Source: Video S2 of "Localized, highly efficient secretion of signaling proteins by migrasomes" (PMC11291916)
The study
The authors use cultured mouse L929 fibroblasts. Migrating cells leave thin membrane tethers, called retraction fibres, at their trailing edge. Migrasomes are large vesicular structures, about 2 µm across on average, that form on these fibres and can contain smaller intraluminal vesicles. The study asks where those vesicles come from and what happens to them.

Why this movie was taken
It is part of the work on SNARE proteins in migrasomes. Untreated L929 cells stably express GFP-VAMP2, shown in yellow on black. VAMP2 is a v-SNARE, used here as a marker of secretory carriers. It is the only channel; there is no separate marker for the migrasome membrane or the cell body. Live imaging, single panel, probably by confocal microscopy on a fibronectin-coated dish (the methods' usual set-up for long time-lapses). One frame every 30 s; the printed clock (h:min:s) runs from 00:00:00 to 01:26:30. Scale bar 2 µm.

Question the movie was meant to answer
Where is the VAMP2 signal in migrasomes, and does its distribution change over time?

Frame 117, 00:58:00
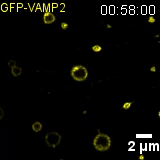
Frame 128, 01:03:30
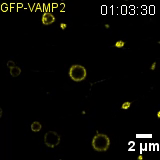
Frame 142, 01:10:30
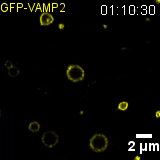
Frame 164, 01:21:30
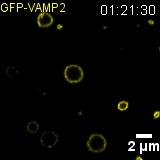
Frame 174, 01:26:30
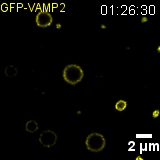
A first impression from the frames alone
The roaming VAMP2 cluster appears to settle at one preferred wall site. Seen: between about 34 and 56 min the bright cluster occurs on every side of the migrasome. From 58:00 to 01:19:00, whenever a patch is clear in the sampled frames, it lies in nearly the same sector of the wall. It fades there (59:30–01:04) and rebuilds there (01:06:30–01:19:00). It then disappears, and a knot is later seen on another side (01:24–01:25:30). Inference: the material may switch from loose, mobile docking to a preferred docking or fusion site. Candidates are a membrane domain rich in target SNAREs, a former tether attachment or an adhesion spot. Repeated reappearance at one place argues against independent random focal excursions. Loss of mobility through attachment or crowding is an alternative.

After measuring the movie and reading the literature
Roaming vesicle cluster stops at one wall spot
In one of the four migrasomes followed in this movie, a bright clump carrying the secretion protein VAMP2 wandered round the wall for about half an hour and then stayed for about 22 minutes near one spot, where the outline already had a very slight corner.

No marker of target SNAREs, adhesions, actin or membrane was imaged with this movie, and it is one focal plane, so why the clump stops cannot be tested. What can be tested is where it is.

In one of four migrasomes followed, a bright VAMP2 clump visits all sides of the wall from 30 to 57 min (SD 111°, R=0.15). From 57:30 to 79:30 it stays near 132° (SD 14°, R=0.97), within 25° of 130° in 32 of 34 clear frames. Steps tend to continue in one direction before (+0.39) and to reverse after (-0.42). So the reader's observation is confirmed, with two corrections. The clump had already paused for 9 min at 14°, so it slowed in stages. And it mostly dimmed in place during the "fade" (10 of 13 frames), so "repeated reappearance" is largely one patch changing in brightness or depth.

Whether the place is special is less certain. A shoulder of the outline at 125-130° is present in 4 of 5 windows before the clump arrives and remains just after it has gone, so the clump's blur did not create it. Its history suggests the root of an old fibre, opposite the remaining one. But it is under one pixel, no fibre can be followed from it after frame 96, the clump ignored the visible fibre root, and its earlier pause was at no fibre. I give this 35%.

The main rival is plain loss of mobility. Free diffusion at the measured step with little position noise is unlikely (P 0.006-0.042), but slow drift with strong shape jitter fits (P 0.14-0.55). The data therefore show near-immobility, not attraction to a preferred site.

A fusion site is not shown: the rim does not brighten as the clump fades, and SNAP23 surrounds the whole rim in the paper's still.

None of three neighbours repeats the sequence: one holds a fixed spot throughout, one has brief patches away from its fibre root, one keeps moving. Two other movies lack VAMP2.

The paper says only that signal moves to the membrane; Fig. 2h appears to show the same migrasome without discussing position. Fig. 1h, a still, shows Rab8a clusters at both fibre entrances, the closest precedent; roaming then confinement is known for synaptic vesicles. What is new is one timed example.

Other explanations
1. Loss of mobility with no special site: about 40%, not excluded. Dwell alone: free diffusion on a sphere gives P about 0.10-0.15 at the observed 6-7° median step, 0.03-0.05 or less at the earlier slow spell's 8.4°; resampling frames 97-114 gives P=0.003 or 0.03 depending on threshold, 0 of 20,000 with all earlier steps. Displacement ratio: free diffusion at 8-13° per frame with position noise up to 4° is unlikely (P 0.006-0.042), but slow drift of 4-6° per frame plus 7-9° of shape jitter fits well (P 0.14-0.55). A fixed spot in the faint migrasome jitters by a median of only 1-2° at most epochs, which argues against pure measurement noise, but a larger, changing clump could jitter more. For: mobility was already falling in frames 97-114.
2. Different patches crossing one focal plane: under 10%. For: single plane, dimming at 119-131, late knot elsewhere. Against: dimmed patch at the same angle in 10 of 13 frames. One patch moving in depth is compatible with the main reading.
3. Optical bias: under 5%. All rims are slightly brighter on the left, but the lower migrasome is 0.93-1.06 at 120-150° against 1.24-2.08 here in frames 116-160.
4. A membrane fold or protein domain without vesicles: 15%. Against: knots lie inside the rim at frames 150-151.
5. SNARE-rich docking or fusion site: untested. Against fusion at the fade: rim median does not rise (58→55).

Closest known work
Nearest opened: PMC11291916 (source), same movie; Fig. 1h already shows, as a still, carriers (Rab8a) at fibre entrances. New: only the timed change from roaming to staying, in one migrasome.
PMC12948204 (opened in part): synaptic vesicles move freely, tether, then show confined motion until fusion. Same order of events; differs in neurons, single vesicles, seconds, and proven fusion.
PMC9950420 (opened in part): TSPAN4 domains move along tubes onto swellings and stay; membrane domains, not carriers.
PMC11103717 (opened in part): migrasome imaging methods; nothing found on carrier mobility.
PMC11900186 (not opened): migrasomes start at fibre junctions.
PMC1762430 (not opened): syntaxin-dependent docking of secretory vesicles.

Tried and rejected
Whole-sector optical bias (rejected). Duplicate frames (none). Patch blur as cause of the shoulder (rejected: present with the patch elsewhere in 4 of 5 windows and in 161-168 without it). First circle fit failed on the lower migrasome and was re-seeded. A persistent long NW fibre was suspected but rejected: beyond 4.5 px there is essentially no NW signal after frame 96. Top migrasome's position not used (label overlap). Displacement plateau as proof of attachment: rejected as proof, since slow drift plus shape jitter fits.

